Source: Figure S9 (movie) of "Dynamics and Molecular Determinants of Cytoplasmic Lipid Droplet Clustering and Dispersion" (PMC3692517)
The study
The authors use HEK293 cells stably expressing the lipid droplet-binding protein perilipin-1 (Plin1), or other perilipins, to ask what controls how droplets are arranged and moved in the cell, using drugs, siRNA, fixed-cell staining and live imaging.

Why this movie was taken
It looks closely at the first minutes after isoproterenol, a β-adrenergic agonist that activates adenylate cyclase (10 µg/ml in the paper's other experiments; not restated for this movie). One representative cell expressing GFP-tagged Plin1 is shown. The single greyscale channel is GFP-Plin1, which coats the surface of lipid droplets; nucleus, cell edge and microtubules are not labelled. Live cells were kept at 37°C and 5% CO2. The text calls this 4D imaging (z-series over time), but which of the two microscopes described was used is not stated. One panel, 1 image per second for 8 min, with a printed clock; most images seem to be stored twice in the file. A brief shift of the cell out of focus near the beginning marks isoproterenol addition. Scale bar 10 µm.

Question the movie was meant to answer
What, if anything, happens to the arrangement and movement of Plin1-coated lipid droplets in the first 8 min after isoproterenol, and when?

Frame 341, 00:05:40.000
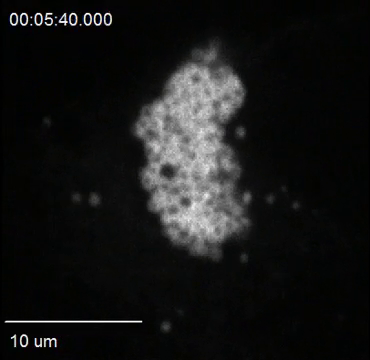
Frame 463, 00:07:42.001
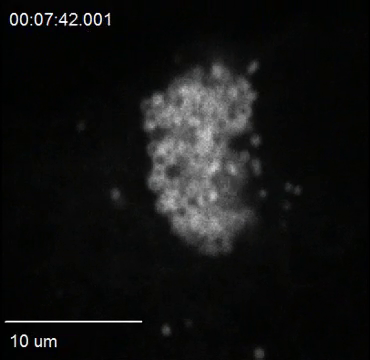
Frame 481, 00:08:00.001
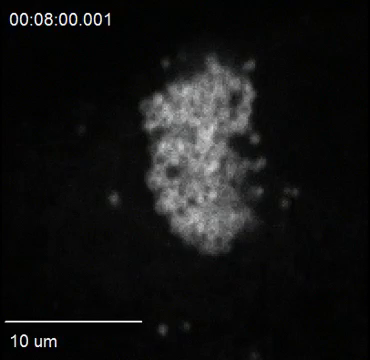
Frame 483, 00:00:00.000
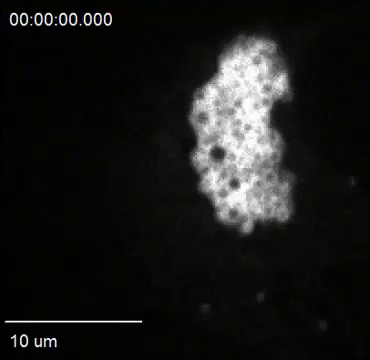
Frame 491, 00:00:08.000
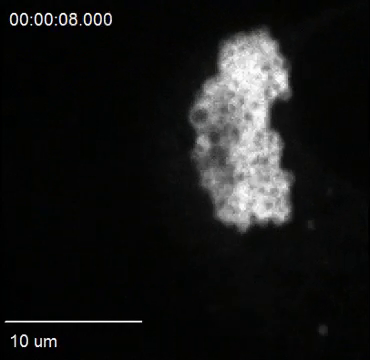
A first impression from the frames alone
A cleft opens opposite the notch, as if the cluster were starting to divide into two lobes. A dim patch on the flank opposite the notch at 360-382 s becomes a dark band by about 440 s and an edge cleft by 462 s. It lies roughly level with the notch on the other side, leaving a brighter central bridge between upper and lower masses. This could be the start of fission at the narrowest place rather than erosion of single droplets. The large core and its smaller neighbour keep their spacing meanwhile, so it is not a stretch of the whole cluster. The dim patch comes first, which suggests thinning in depth before the gap reaches the edge. Division is inference; the movie ends with the lobes still joined.

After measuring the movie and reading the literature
Small side gap opens in loosening droplet cluster
In the one cell filmed, a gap about a micrometre long opens on one side of the lipid droplet cluster and stays open to the end, but other gaps come and go at the same time and the two halves do not measurably move apart, so it looks more like ordinary loosening than the start of division.

The first question, whether this cluster divides at the gap, cannot be answered: the movie stops with the halves joined, and there is no depth information. What follows rests on one cleft in one cell, because the second half of the file repeats the first.

Within minutes of isoproterenol, droplets coated with perilipin-1 that were packed in one mass begin to loosen. Late in the movie a gap does open on the left flank, roughly level with the notch on the other side. That spot loses about half its relative brightness between 368 and 448 s while droplets directly above and below stay bright, and sharpness is steady. It starts as a droplet-sized pit at about 376 s, becomes a band about 1.2 um long at 436-444 s, and reaches the edge at about 454-460 s.

The dim patch named as its forerunner is somewhere else. It lies more than a micrometre deeper and partly brightens as the gap forms. Thinning that starts there and spreads out to the edge was therefore not recorded.

Nor is this the only gap. A hole in the upper right opens, nearly closes at 456-462 s and opens again; a top cleft opens at about 406-430 s and mostly fills. Such gaps come and go while the mass loosens.

Some evidence goes against my reading. The left cleft, unlike the other two, stays open to the end. The waist is about 0.4 um (8%) narrower after 380 s than before. That narrowing starts before the cleft, reverses at about 420 s and depends on threshold. The distance from the dark core to the upper right droplets stays at 6.3-6.5 um; the upper-left tracks were unreliable.

The best reading is local loosening and rearrangement of one or two droplets (about 75%). Early fission is about 15%. Movement of droplets in depth is about 10%; a change of plane alone dims this flank early in the movie. What causes the loosening was not tested.

The paper already reports that this cluster loosens after 2.5 min and sheds droplets and small clusters that may rejoin, and that clusters break into smaller ones from about 4-8 min, unlike controls. No figure opened shows a cleft. S4 shows another cluster becoming several masses, too sparsely sampled to place the splits. What remains new is the course of one gap. Longer three-dimensional recordings of several cells, with untreated controls and labelled microtubules, would show whether clusters divide at their waists.

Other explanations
(a) Start of fission at the waist, about 15%: for, cleft opposite the notch, persistence, about 0.4 um net waist narrowing, and S4 showing that clusters do become several masses. Against, narrowing begins before the cleft and reverses at 420 s, core to upper-right distance constant, inner patch brightens.
(b) Depth effect, droplets moving out of the imaged plane, about 10% as full explanation: for, a change of plane alone dims this flank at 8-30 s, and 0.7-0.8 signal remains inside the gap's inner end. Against, steady sharpness and neighbours. Whole-field focus change is excluded; local depth movement is not.
(c) Organelle or microtubule bundle in the cleft: unlabelled, not testable.
(d) Bleaching or splice: bleaching cannot darken one spot among steady neighbours; excluded.

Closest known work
PMC3692517 (source, opened): nearest. Same cells, drug and movie; reports loosening and fragmentation into smaller clusters. What is left is only the position and course of one cleft in one cell. PMC5342826 (opened, passages): carotenoid droplets in fish xanthophores disperse from a perinuclear aggregate on PKA activation, with EM showing small clusters; no time-resolved cleft. PMC4446796 (opening only, not opened): AMPK-driven droplet dispersion on detyrosinated microtubules; different stimulus. PMC3764060 (opening only, not opened): AUP1 and droplet clustering; not dispersion. The fibroblast study that defined the stages (ref 15 of the source) was not found in six searches.

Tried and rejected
Upper-left and upper-middle tracking disagree in the two directions: no shear or spreading claim made. Hull concavity areas join the notch to neighbouring concavities: not used. Automatic pit areas in a check mix in the notch and dim margins (at 462 s the large entry is the notch): replaced by boxed measures and a montage in a check, which showed that the upper-right hole opens, nearly closes and reopens. A check's widths at single times were replaced by 20-s means. S4 was checked for splitting at its initial indentation: not evident by the third frame and later lobes cannot be matched to it.

